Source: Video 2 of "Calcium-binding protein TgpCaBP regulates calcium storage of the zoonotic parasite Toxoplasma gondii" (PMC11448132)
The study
The authors delete the TgpCaBP gene from T. gondii RH, a single-celled parasite, put it back in a complemented line, and compare these lines with the parental parasites in tests of invasion, growth, egress, motility, secretion and calcium levels.

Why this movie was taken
It is the wild-type (RH, parental) member of a set of three time-lapse movies; the others show the knockout and the complemented line. It films extracellular tachyzoites exposed to A23187, a calcium ionophore used to raise calcium in the parasite cytosol. In the paper's gliding assay, freshly harvested parasites are put in DMEM with 3 µM A23187 on glass coverslips at 37 °C. Single panel, greyscale transmitted-light view with no fluorescent marker evident. The methods say the videos were shot for 10 min; no clock is printed, and the frame interval and whether this file covers the full 10 min are not known. Scale bar 5 µm.

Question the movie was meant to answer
How do wild-type parasites behave, and do they move, in the presence of A23187?

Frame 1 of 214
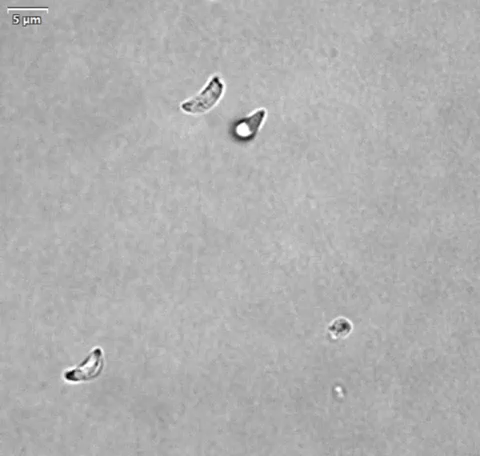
These are extracellular *Toxoplasma* tachyzoites, crescent-shaped cells that a subpellicular microtubule cage and an inner membrane complex hold rigid. They have no cilia and do not crawl by changing shape. From other work, a rise in cytosolic calcium activates calcium-dependent kinases, which trigger micronemes at the apical end to secrete adhesins such as MIC2. Myosin A, anchored in the inner membrane complex, then drives actin and the linked adhesins rearward, so the parasite glides forward. A23187 carries calcium across membranes and bypasses the natural trigger. The movie therefore asks whether wild-type parasites, with TgpCaBP intact, turn that signal into movement.

At the start, two tachyzoites lie on their sides as curved bodies about 6 µm long, with their shape intact. A third, beside the upper one, has a sharp tapered end and a very bright, rounded other end, so it is probably tilted with one pole lifted out of focus, perhaps attached by the other. A round body about 3 µm across could be a tachyzoite standing on end or a rounded, damaged one. Apical and basal poles cannot be assigned with confidence yet. One frame cannot show motion, and without a calcium reporter it cannot show whether calcium has already risen.

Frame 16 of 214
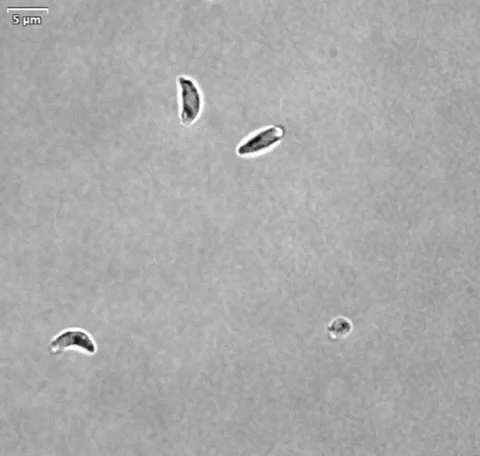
All three crescent-shaped tachyzoites are now reorienting vigorously, either because the myosin A motor is pulling on adhesins that grip the glass or because they are loose and tumble passively. The upper parasite turns through about 55° as it lies on the glass, its neighbour drops from its tilted pose to lie along the glass, which supports the earlier reading of a lifted pole, and the lower one turns until its concave side faces nearly the opposite way. Their centres end about 2 to 3.5 µm away, less than a body length, so this is pivoting and rolling more than sustained gliding. Each body stays curved and firm, so shape change is not what moves it.

The round body stays put, which excludes stage drift. The tiny free particle, which has no motor, also shifts about 2 µm each time the image renews, as far as the cells do, so thermal motion or local flow of loosely attached cells is a real alternative. The apparent onset after frame 10 is not a reliable calcium-response delay: the particle too was motionless before it, so the opening is a held image.

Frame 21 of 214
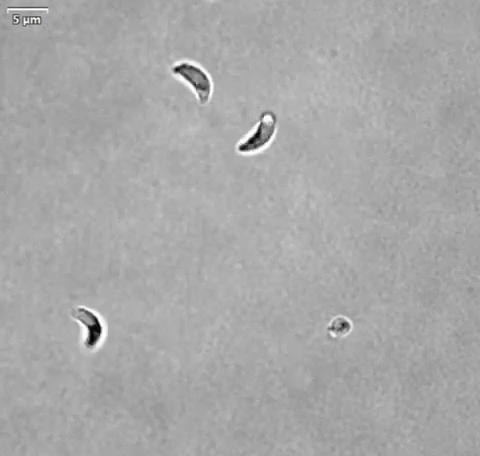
The tachyzoites keep moving, and two behave as though anchored at one end, perhaps where surface adhesins grip the glass while the rest of the body swings free. The lower parasite's dark end moves less than 1 µm as its pale end sweeps through roughly 65° clockwise; the middle one keeps its tapered end in place and turns about 25° the other way. Its rounded end has brightened again, so it has probably lifted back off the glass. In other work, twirling tachyzoites stand on their basal end, so these anchored ends may be basal.

The upper parasite instead shifts about 3 µm and turns toward its concave side, as a short stretch of circular gliding would, though one step cannot separate this from a chance turn. The still round body excludes stage drift, but opposite turns do not by themselves show motor activity, because loose cells that tumble thermally also turn independently. All three moving cells shift in broadly the same direction, so weak flow remains possible. Images repeat before the last jump, so speeds cannot be read.

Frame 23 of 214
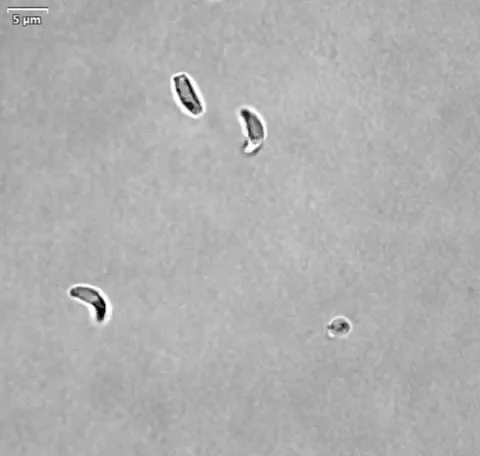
The tachyzoites are still moving, and the lower one now makes a short translation that looks more like gliding than pivoting. Its whole body advances about 3 µm with the pale end in front, turning about 35° toward its concave side. This would fit the counterclockwise circular gliding known from other work (PMC3906025), and would make the pale end apical, but it is a single change of image and so only tentative. Its dark end travels too, so the anchor I proposed there was at most temporary.

The upper parasite shifts about 2 µm and suddenly looks straight, probably because it has rolled about its long axis and its rigid crescent is seen edge-on; such rolls occur in helical gliding but also in passive tumbling. The middle one most simply swings about 45°: its raised pole settles as the other lifts, so any grip seems to change ends, although a full flip would look similar.

The upper and lower parasites move in opposite directions while the round body stays put, which weakens the uniform-flow explanation. It does not choose between motor force and independent tumbling.

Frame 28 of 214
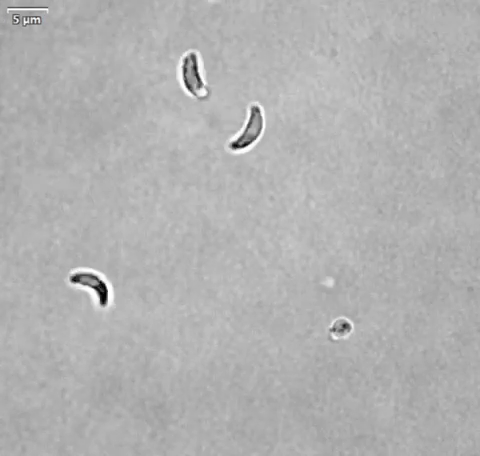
The tachyzoites stay active but mix short shifts with pivoting and rolling, as expected if their grip on the glass is weak or repeatedly made and broken. The upper parasite moves about 2.5 µm, roughly along its long axis, and regains its crescent outline with its trailing end bright and probably lifted. This supports the roll I proposed; advance with rolling fits helical gliding, though a full cycle is not visible.

The middle parasite pivots around its upper end through about 45°, briefly turns pale as though lifted from focus, then settles flat.

The lower parasite turns about 65° counterclockwise, then reappears near its original angle, displaced roughly 2 µm obliquely to its axis. It probably rocked back, which weakens my circular-gliding reading, but a completed circle could be missed because images are held and then jump.

The upper and lower cells shift in similar directions, so weak flow remains possible. A turn that reverses in the next image is also what thermal rocking of a loosely held cell would give, so these movements do not yet show motor activity.

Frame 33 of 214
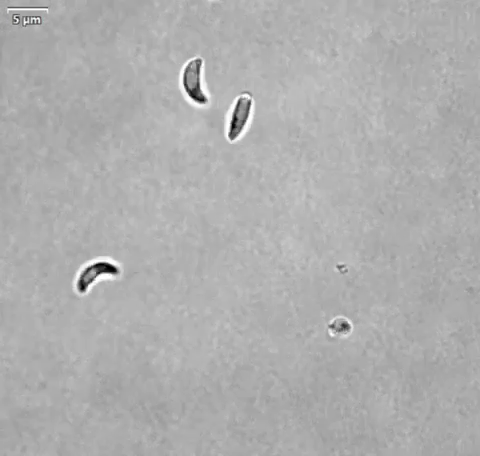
The tachyzoites are now mostly pivoting and rolling in place, as cells held at one changing contact would, whether a motor or thermal motion turns them. The lower parasite turns about 70° counterclockwise while its midpoint shifts only about 2 µm. Its dark end makes the wide sweep, and late in the turn the pale end hardly moves. That reverses the roles seen around frame 21, so either end can apparently act as the pivot. It also weakens my tentative reading of the pale end as a leading apical pole, because this turn does not follow the body's own arc as circular gliding would.

The middle parasite moves about 2 µm and turns from crescent to straight, with little change of heading, most simply a roll about its long axis. The upper one shifts only about 1 µm, but its bright end darkens as it settles back toward the glass.

A free particle moves by 1 to 3.5 µm per image and changes focus, so small objects without a motor travel at least as far. The upper and middle cells move in opposing directions, which uniform flow would not explain but independent tumbling would.

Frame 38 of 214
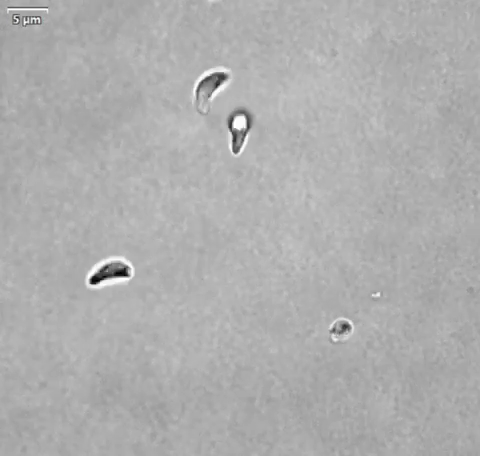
The tachyzoites are still lifting, rolling and turning more than travelling, which suggests they grip the glass over only part of the body, or barely at all. The middle parasite tips up: its tapered lower end first swings about 30° counterclockwise and then partly back, while the opposite end becomes bright and rounded and the outline foreshortens. This is close to its pose at the start, so it has probably gone from lying flat to standing half upright. In other work, upright tachyzoites twirl on their basal end, but no full spin is visible here.

The upper parasite turns about 55° clockwise toward its concave side. Its far end sweeps about 4 µm while the other moves little and turns pale, probably by leaving focus. The body stays whole, so lysis is unlikely. The lower one slips about 2 µm and broadens from a crescent, consistent with a roll.

The upper and lower cells shift the same way, and a free particle moves about 5.5 µm in much that direction, so flow may carry them. Unequal turns and tilts are expected from tumbling as well as from a motor, so they do not decide the cause.

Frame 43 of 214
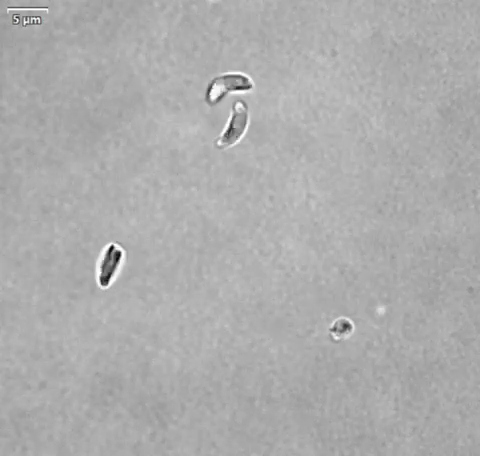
The tachyzoites keep making short, uncoordinated movements, as expected if each is loosely held, with either its motor or thermal motion working against a changing grip. The upper parasite looks straight, then regains its crescent as it advances about 3 µm with its dark end roughly in front, turning about 35° clockwise toward its concave side. This most simply combines a roll with a short shift. Its bright rear end has probably lifted, so the body may not be fully attached.

The middle parasite leans further, then drops from half-upright to a flat crescent. It shows no spin while upright, so twirling remains unsupported.

The lower parasite turns about 50° counterclockwise toward its convex side. One end slips and then holds while the other sweeps round; the body ends straight, probably having rolled. This fits pivoting better than circular gliding.

The lower cell moves opposite to the free particle in both steps while the round body stays put, which weakens the case for uniform flow. The particle itself doubles back by about 3 µm, as thermal motion would make it, so passive tumbling of the cells stays likely.

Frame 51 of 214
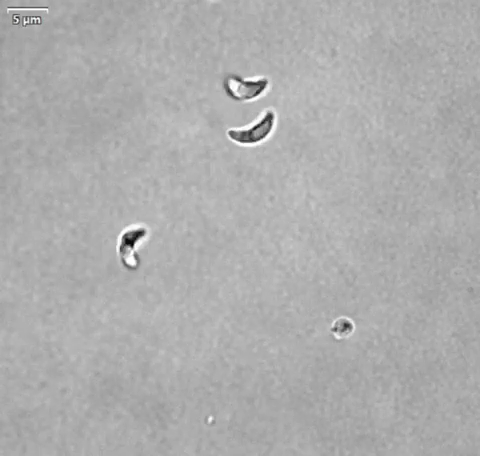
The tachyzoites keep rolling and shifting on weak or changing grips, and the upper one now gives the clearest roll so far. Its hollow side faces the middle parasite, its body brightens as though lifted from focus, then it narrows to a straight, edge-on outline and opens with the hollow facing away, while the same end seems to stay bright. The most direct reading is about half a turn around the long axis. Its centre shifts only about 2 µm, so this resembles part of a helical glide without the full advance, though a cell loose in the medium could roll the same way.

The lower parasite rolls from straight back to crescent and ends about 4 µm away, in three zigzag steps rather than one run along its axis, with its rear bright and probably lifted. The middle one pivots about 35° clockwise; its far end brightens, then darkens as it settles flat.

All three shift in broadly similar directions, so weak flow may help carry them. Neither their separate rolls nor the stationary round body distinguishes motor force from tumbling. None has made sustained progress, and all stay whole.

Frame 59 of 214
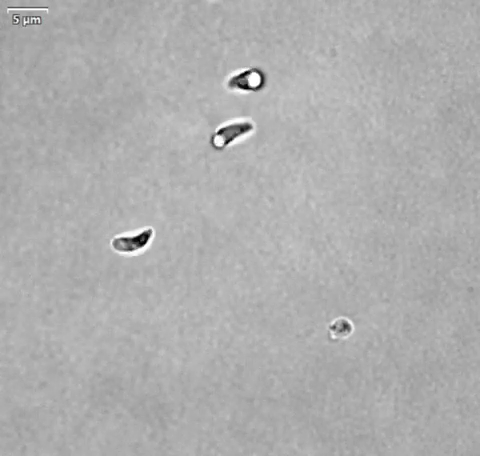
The tachyzoites are still rolling and tipping on the spot, and the upper one now gives the first hint of twirling, the upright spin known from other work. Its bright end rises further and its outline foreshortens. That raised end then points to successively different sides until it faces almost opposite its start, while the centre ends only about 1 µm away. The apparent sense is counterclockwise, whereas twirling is usually described as clockwise (PMC3906025). With so few poses, tipping over through vertical or an exchange of raised ends fits too.

The lower parasite settles flat, then its hollow side flips as it passes through a straight outline, consistent with roughly half a roll and almost no advance. The middle one swings up until its end nearly touches the upper cell, then swings back as its other end lifts and its curve reverses, so it has probably rolled too; it ends about 3 µm away.

The three cells turn independently, which fits either motor activity on patchy adhesion or passive tumbling of parasites that are hardly attached. Only their small net travel is clear.

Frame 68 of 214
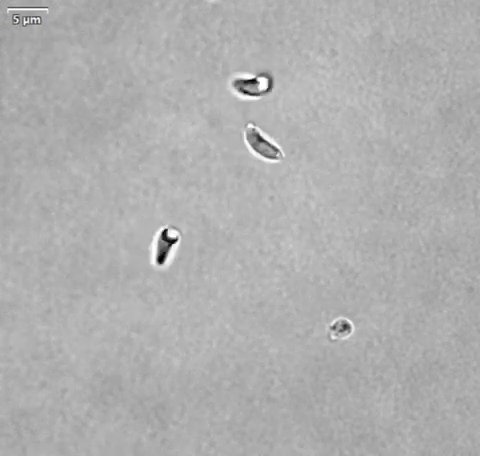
The tachyzoites now shift farther than in the last interval, but by rocking from pose to pose rather than gliding smoothly. The middle parasite's raised end swings about 80° clockwise as the body tips up. It then rocks partly back and settles into a flat crescent, its centre having moved about 4 µm roughly toward its tapered end. This could come from force passing through one contact after another, but a passive lift and drop could also displace it.

The lower parasite turns about 50° counterclockwise, rolls from crescent to straight, and also moves about 4 µm, most of it in one step as it tips up. First one end brightens, then the opposite one, so any grip changes ends. Its briefly forked look at frame 63 is gone by frame 66, which suggests its hollow side seen face-on rather than division.

The upper parasite nods, with its raised end staying on much the same side. This weakens my hint of twirling.

All three shift broadly the same way, so weak flow may help. Opposite turns do not exclude it, since loose cells carried together still tumble separately.

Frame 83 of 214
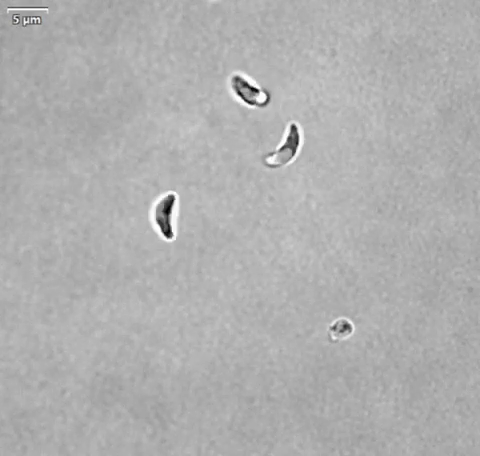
The three tachyzoites now begin to differ, because the upper one appears to settle onto a firm contact while the others stay loose. It first stands almost on end, the pose from which twirling starts: its outline shrinks to a near-round body with a bright raised pole. That pole then sweeps about 80° clockwise as the cell leans down, while its centre shifts under 2 µm, and from frame 78 it barely moves. The direction matches twirling known from other work, but the first tilt ran the other way and no turn completes, so this only partly revives that hint.

The lower parasite turns about 95° counterclockwise by frame 81 while moving about 5 µm, then most simply swings back by about 75°, so this is not circular gliding. The middle one moves about 5.5 µm in two successive images as one end, then the other, lifts, and comes back about 3 µm by frame 83. Such reversals argue against steady flow and against a sustained glide, and fit tumbling of poorly attached cells.

The round body looks unlike the upright tachyzoite, so it is more probably a rounded, damaged cell.

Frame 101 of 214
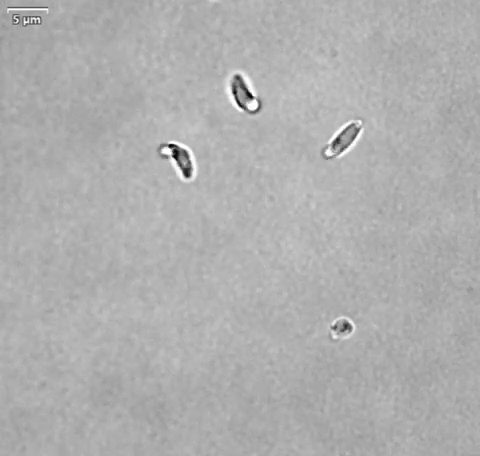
The middle and lower tachyzoites now travel about 7 µm each, slightly more than a body length and the farthest net progress yet, as a motor on short-lived grips, or weak drift of tumbling cells, could produce. The middle parasite first shuttles back and forth, then advances while passing through a straight, edge-on outline. By frame 98 it regains nearly its starting pose, with one end bright. A body-length advance with a return to the same pose is close to one helical cycle, but its axis swings widely on the way and it moves partly sideways, so a tumble fits equally well.

The lower parasite turns about 90° clockwise, tips and rolls briefly, then makes most of its advance after frame 89, over half of it in three steps with further turns both ways. This opposes the usual counterclockwise circular gliding.

The upper parasite stays put, its centre steady to within about 1 µm and its raised end nodding only about 20°, so it is probably tethered and twirling loses support. Two cells travelling nearly at right angles, beside a stationary tachyzoite and round body, make uniform flow a poor explanation, though local flow and tumbling remain possible.

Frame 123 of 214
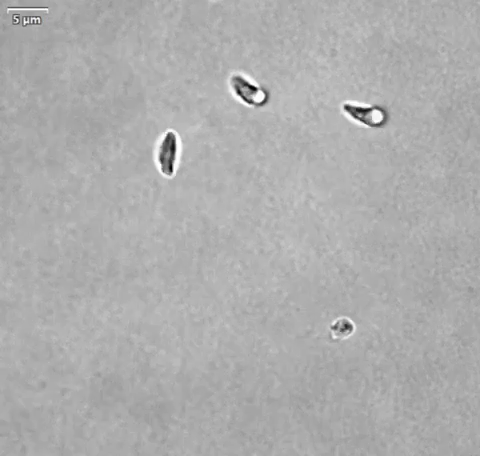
The three tachyzoites now show different degrees of attachment. The one nearest the round body seems to let go completely: its whole length turns pale and then uniformly bright and blurred, so both ends have probably left the focal plane together. It then settles as a sharp, flat crescent, turns about 40° clockwise, turns pale again at frame 121, and finally tips one end up as it shifts about 3 µm. In other work, the protease ROM4 helps shed surface adhesins (PMC2858701), which could contribute here, but simple lack of grip would do. Because an unattached cell cannot glide, some of this displacement must be passive.

The tachyzoite on the far side of the upper one tips and rocks by up to about 45° either way, then swings abruptly through about 80° between frames 118 and 121 and about half back, passing from crescent to straight. It ends less than 2 µm away, so its turning brings no advance. The upper parasite only swings its raised end about 20° counterclockwise, then holds still, further weakening twirling. The body-length progress of the last interval has not continued as sustained gliding.

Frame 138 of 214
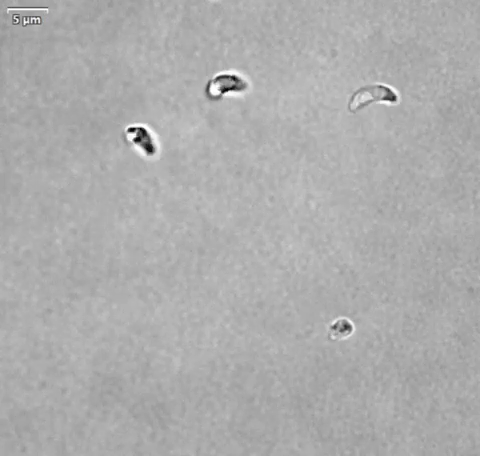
The parasite nearest the round body apparently leaves the glass again, so its attachment is at best intermittent. It drops from its tipped pose to a flat crescent, tips up again, then turns uniformly bright and blurred along its whole length, as in the last interval. It ends about 2.5 µm away, with its hollow side reversed and one half pale. That half is probably out of focus, but its thin, ghostlike outline leaves early loss of cell contents possible.

The upper parasite, nearly still until frame 131, abruptly reorients by frame 133, its centre jumping about 2 µm. If the same pole stays raised, it has swung about 115° clockwise, the direction of twirling; an exchange of raised ends fits as well, and the new pose then holds. A sudden change between two still poses looks like one contact giving way and another forming.

The third parasite rolls from straight to crescent and back, turns, then tips one end up, moving about 3.5 µm in all. All three reorient with little travel, which unstable adhesion explains whether the turning force is the motor or passive tumbling.

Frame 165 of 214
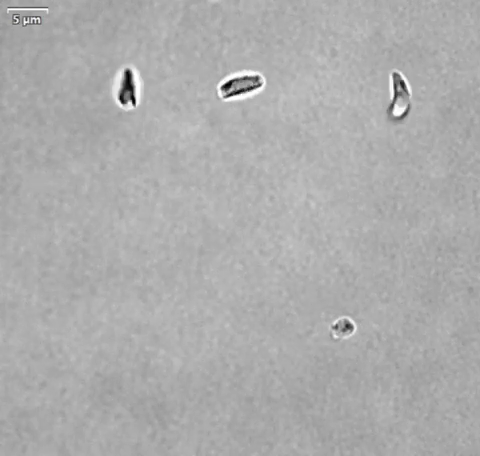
The three tachyzoites still differ in grip, and the one beyond the upper parasite now makes the best progress, ending about 7 µm away, roughly a body length. About half comes early, by frame 143, roughly along its long axis as it drops from tipped to flat. It then tips up, settles, and reverses its hollow side through a straight outline between frames 151 and 161, consistent with half a roll. Advance followed by rolling resembles part of a helical glide, but the two are poorly coordinated, so a tumble between contacts also fits.

The upper parasite lowers its raised end and lies edge-on, rocking up to about 45° with little travel after frame 143. It probably grips along more of its length, and twirling loses support.

The parasite nearest the round body lifts, turns and resettles repeatedly, moving about 3 µm net. Its ghostlike look comes and goes, so defocus is likelier than the loss of contents I considered. Weak attachment probably wastes its motor force, though it may be tumbling passively.

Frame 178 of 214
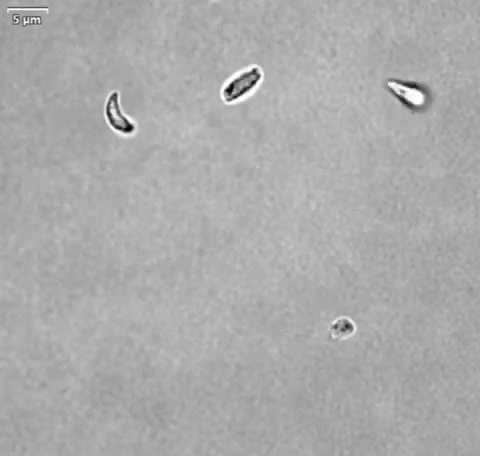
The tachyzoites still move in isolated steps. The one beyond the upper parasite rolls from edge-on to crescent and then, by frame 169, advances about 3 µm roughly along its axis, turning about 40° counterclockwise toward its concave side. That fits a brief piece of circular gliding, but it then stalls: its leading end lifts and settles, and the body turns edge-on and regains the same crescent, most simply rocking there and back. One aligned step among many that are not aligned could also be chance.

The upper parasite swings through roughly 45 to 60° in both directions and rolls briefly to a crescent, yet its centre moves only about 1 µm, so it probably remains tethered.

The parasite nearest the round body settles, turns pale, then tips steeply with one pole bright again, shifting up to 2.5 µm between images but ending close to where it began. Its recovered contrast further supports defocus over lysis. It shows no continuous spin. Cells that shuttle like this are poorly explained by uniform flow, but local tumbling accounts for the shuttling without any motor.

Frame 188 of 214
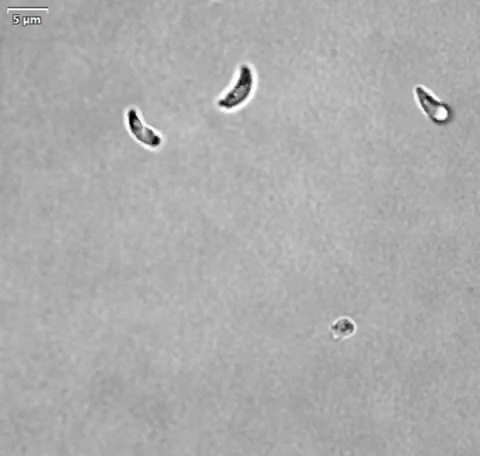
The two looser parasites now move together, so weak flow carrying them is at least as likely as gliding. The one beyond the upper parasite moves about 3.4 µm, just over half a body length, roughly but not exactly along its axis. On the way its hollow side reverses by frame 181 and returns by frame 188. In other work a helical glide pairs a half-turn about the long axis with a flip back and forward travel (PMC3906025), so the sequence resembles one cycle, but rocking there and back while drifting fits too, because the edge-on stages are not caught and held images hide them.

The parasite nearest the round body turns pale along its whole length, probably lifting free again, then resettles with one pole bright. It shifts almost the same distance in nearly the same direction, although it can hardly be gripping the glass for all of that time.

The upper parasite opens from edge-on to crescent and turns about 20° counterclockwise with almost no travel, so it probably remains tethered. Its stillness, like the round body's, excludes stage drift but not flow past gripped cells.

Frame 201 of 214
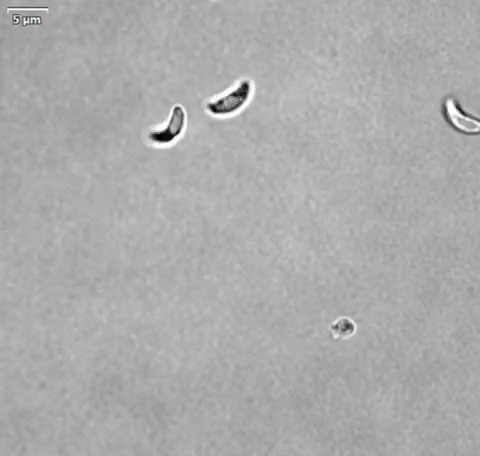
The parasite beyond the upper one now gives the best resemblance yet to circular gliding, the counterclockwise motion expected when the motor drives a rigid crescent lying on its side. It turns about 95° counterclockwise toward its concave side while its hollow side stays on the inside of the turn, so no roll is needed. The turn is not smooth. Until frame 195 its rear end swings out while the front hardly moves, which is pivoting; the body then slips and turns partly back by about 15 to 20°; and after frame 197 it advances about 3.5 µm, front end leading. The leading end may be apical, but no circle is completed, and a few steps in the right order can arise by chance in a tumbling cell.

The upper parasite holds until frame 199, then turns about 20° clockwise and shifts about 1.5 µm, so its tether probably slips. The third parasite stays pale and ghostlike, probably lifted from focus. It turns back and forth, then moves partly out of view and may be tumbling passively.

In the last step, the upper parasite moves opposite to the arcing one, so uniform flow does not explain both.

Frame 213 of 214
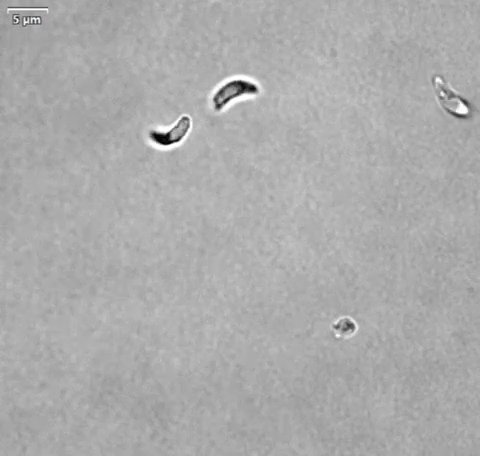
The parasites are still active at the end, but with more rolling and rocking than travel. The upper parasite gives an unusually complete half-roll: its hollow side narrows to a straight, edge-on outline by frame 207, then opens on the opposite side by frame 209. Both ends stay sharp and its centre shifts only about 1 µm, so it probably turned along the glass, as in part of a helical glide without the advance. Because it keeps contact, this roll is a better candidate for motor force than the movements of the looser cells.

The neighbour that had begun to arc does not continue. Its dark end stays almost fixed while the pale end swings about 15 to 25° clockwise, against its earlier turn, so it is probably held again and the circular glide remains a fragment. The third parasite returns fully to view, still pale, and swings about 50° each way before one pole brightens, which fits passive tumbling.

Overall, these wild-type parasites do change position and pose in A23187, but without sustained gliding, and much of the movement needs no motor. Without an untreated control or calcium reporter, this movie cannot show that calcium caused it.

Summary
*Toxoplasma* tachyzoites move as rigid crescents. From other work, raised cytosolic calcium triggers microneme adhesin secretion, and myosin A pulls the linked adhesins rearward. Here three crescents pivot, roll and tip from the first new image (frame 11) to the end, though images are held for two or three frames, so speeds cannot be read directly.

The upper parasite is loose at first, shifting about 1.6 µm per image up to frame 50. It then tips upright and settles: from about frame 86 to 131 it hardly moves. It jumps to a new pose by frame 133 and later rocks and rolls almost on the spot. The other two stay loose throughout, shifting about 1.4 µm and turning about 30° per image. Over the movie they end about 31 µm (initially lower) and 25 µm (middle) from their starts, against about 4 µm for the upper one. The round body barely moves. All three crescents stay whole; none completes a circle, helix or twirl.

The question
Wild-type parasites do change position and pose in A23187, but this movie does not establish that they glide. The two travelling cells step as far across their long axis as along it, and one step's direction does not predict the next, whereas a cell driven forward along its axis would give persistent, axial steps. Small free particles, which have no motor, move at least as far per image. If the movie's 83 distinct images span the stated 10 min, they are about 7 s apart, and thermal motion of a loose body this size would be of similar size to these steps and turns. Images that sparse could also hide rapid circular or back-and-forth gliding. The net distances exceed what random steps alone would usually give, so a slow drift is added. It points different ways in the two cells, which excludes stage drift and uniform steady flow but not local or changing flow or weak motility. The best motor candidates are the arc at frames 195–201 and the upper parasite's roll at 205–209, made with little displacement. A23187 does raise tachyzoite motility in other work (PMC3514314). In the companion knockout movie most parasites I followed stay fixed, but one loose cell turns as much and steps nearly as far per image as these, while the complemented-line movie again mixes fixed and travelling cells. How many cells are attached therefore matters as much as genotype. There is no untreated control or calcium reporter.

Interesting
1. The clearest change is in attachment: the upper parasite goes from tumbling to tethered while its neighbours stay loose. Calcium-driven adhesin secretion could cause this, and the actomyosin system itself promotes attachment (PMC5242020), but chance contact would also do. Sure of the change, unsure of the cause. Test: interference reflection microscopy with MIC2 staining, with and without ionophore.

2. One parasite repeatedly turns pale or blurred along its whole length, then recovers contrast (frames 101–165), so it probably leaves the focal plane. Fairly sure of defocus, unsure whether release is active, for example through ROM4-dependent shedding. Test: a viability dye for lysis and ROM4-depleted parasites.

3. Loose cells can look motile in such an assay. Sure that step size alone cannot separate the two here. Test: fast imaging of many cells, beside cytochalasin D-treated, fixed and solvent-only parasites, scoring axial persistence and attachment rather than displacement.

